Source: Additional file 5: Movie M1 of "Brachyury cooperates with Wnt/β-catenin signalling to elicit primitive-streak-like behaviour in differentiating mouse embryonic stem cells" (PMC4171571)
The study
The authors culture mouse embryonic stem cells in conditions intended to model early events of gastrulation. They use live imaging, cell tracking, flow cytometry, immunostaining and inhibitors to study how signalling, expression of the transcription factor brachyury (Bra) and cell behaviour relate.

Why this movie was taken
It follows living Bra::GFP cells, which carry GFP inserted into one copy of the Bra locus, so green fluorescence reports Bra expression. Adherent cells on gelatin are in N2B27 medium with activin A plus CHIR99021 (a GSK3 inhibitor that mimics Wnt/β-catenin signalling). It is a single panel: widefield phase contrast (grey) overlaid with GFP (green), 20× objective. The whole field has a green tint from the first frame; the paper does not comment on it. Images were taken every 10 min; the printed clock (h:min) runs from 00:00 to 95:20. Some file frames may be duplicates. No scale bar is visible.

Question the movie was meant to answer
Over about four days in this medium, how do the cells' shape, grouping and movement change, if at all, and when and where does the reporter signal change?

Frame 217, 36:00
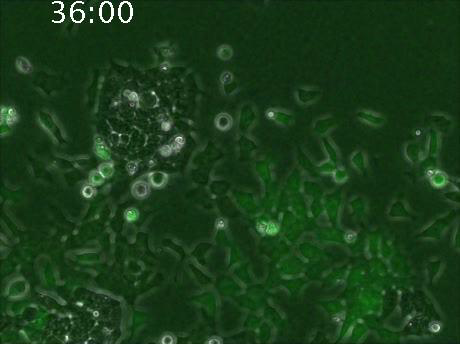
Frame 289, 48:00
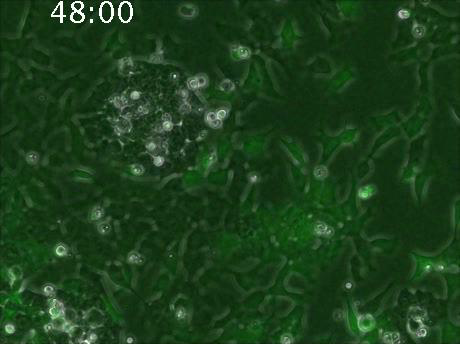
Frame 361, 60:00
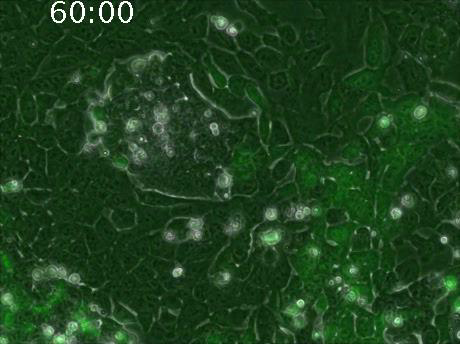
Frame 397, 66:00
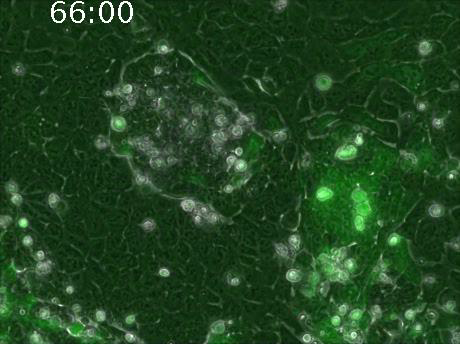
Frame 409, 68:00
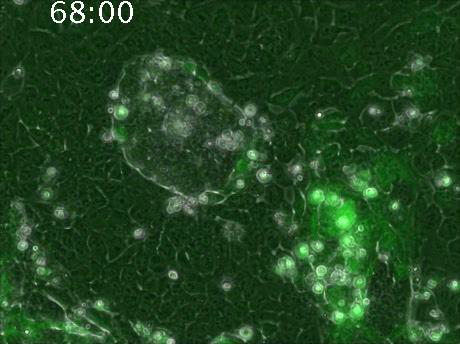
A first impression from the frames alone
The neighbourhood of one negative island repeatedly holds some of the strongest attached-cell reporter, while the compact colony gains no such collar. Frames: flat cells beside the island are among the brightest at about 36-42 h. After much of the surrounding signal fades, a strong patch concentrates next to the same island from 63-66 h and remains to 95:20. The compact colony also touches positive cells but shows only a few at its rim. Inference: medium ligands are shared, so a local cue such as Wnt, Nodal or FGF secretion, matrix or retention by adhesion may maintain Bra or hold positive cells there. The island's neighbours may also simply descend from the earliest strong responders, and stacking raises the late brightness.

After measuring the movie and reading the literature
Bright Bra cells gather beside one dark island
In one filmed stem-cell culture, cells glowing for the gene brachyury are unusually bright beside one small dark island at three separate times, but the lasting late patch brightened most strongly some distance away and then drew together against the island, so the film gives no good evidence that the island keeps its neighbours switched on.

What cannot be tested comes first: cells could not be tracked through confluence, there is one island in one Bra movie, and no perturbation removes it. Cause is therefore open.

The first reader saw that cells beside the small lower-right island are repeatedly bright, while the large compact colony gains no collar. Hourly ring measurements support this, with gaps. The island's ring is exceptional (at least the 95th percentile of random rings) at 5 of 7 time points at 36-43 h, 2 of 6 at 54-60 h, and 24 of 26 from 70 h, but at 0 of 33 other time points; the compact colony's ring stays near or below background. At 36-43 h it is one coherent group of flat cells on the west flank.

The neighbourhood is not held steadily. Within about four hours the early group shifts away to the frame edge and dims, while the island stays; bright pixels near it fall from 1213 to 117, and its neighbours become average. The lasting patch then brightens most strongly elsewhere: at 62-66 h its peak is 70-90 um from the island, joined by a weaker column, and it arrives only at about 74 h. Its area falls by a third during 66-78 h at near-constant total signal. Backward flow expands the patch more than 133 of 133 control patches in each of four overlapping intervals. I read this as a positive sheet drawing together onto the island. The end state is a cap on the north and west.

Three measurements cut against a pure contraction account. Flat-cell signal rose from 295k to 405k at 54-65 h, so cells brightened or accumulated first. Constant total signal depends on including rounded cells, which carry up to half of it. The brief 55-58 h episode beside the island is unexplained. A local cue therefore keeps about 10%, and boundary sorting about 20%.

Fig 1A makes island-secreted Wnt less likely, because blocking Wnt secretion barely affects Chi-induced Bra, although Act/Chi with that inhibitor is not shown; Nodal and FGF remain possible. M2 carries another reporter and ends at 60 h; 2 of 3 colonies there have positive rims.

The paper shows the patch in Fig 4A without discussing the island. Figs 2C and S2C already show a Bra-negative compact core directly beside Bra-positive cells, and gastruloid work describes islands among T-Bra cells that sort. What remains is one time course of a known arrangement. The observation is partly right; the maintenance reading is not supported, though not excluded.

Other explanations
1) Local cue from the island maintains Bra: about 10%. For: three bright episodes beside one island, including 55-58 h. Against: 0 of 33 time points between episodes are exceptional with the island still there; the late peak began 70-90 um away; the cap is one-sided. Fig 1A: IWP3, which blocks Wnt secretion, abolishes Act-induced Bra but leaves Chi-induced Bra near its control; no Act/Chi plus IWP3 bar is shown. A Wnt cue is thus less likely with Chi present; SB43 abolishes Bra in Act and in Chi alone, so an endogenous Nodal-type input is not excluded, and FGF is untested.
2) Sorting or adhesion at the island boundary: about 20%, compatible with the main account at 74-95 h. For: sharp boundary, known in gastruloids. Against: one-sided, n=1, no adhesion marker.
3) Stacking and rounded cells: raises the late mean (21-54% of signal at most sampled times from 64 h) but does not explain the flat early group. Under 5% as the whole story.
4) Chance in one island: cannot be excluded. A bottom-left colony also had green flat cells on one flank at 24-42 h, and its corner later became strongly green with no visible dark core.

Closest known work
PMC4171571 (source, opened): Fig 2C and S2C show a Bra-negative compact core directly beside Bra-positive cells in the same medium; fixed, no time course. PMC9033300 (opened, passages): E-cadherin islands surrounded by T-Bra cells in 3D gastruloids, with flow and sorting; here 2D, no adhesion marker, one-sided. PMC6176930 (opened, passages): T+ cells at lower local density in confined 2D colonies, sorting proposed; micropatterned. PMC5807051 (abstract only): radial patterning on micropatterns. Left as new: only the time course, in one island, of three bright episodes and a late patch drawing in from 70-90 um away.

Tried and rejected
Automatic M2 colony masks merged colonies with scattered cells; hand ellipses used instead. 'Inside island' signal after about 78 h is contaminated by ellipse error and overlap, so not used. A null of rings with dark centres was near 100% at most times and uninformative. My first draft called the 44-50 h neighbours dim (they are average), said IWP3 suppresses Bra generally (Fig 1A shows this for Act, not Chi), and left out the 55-58 h episode; all three are corrected. Constant total signal at 66-78 h fails if rounded cells are excluded.

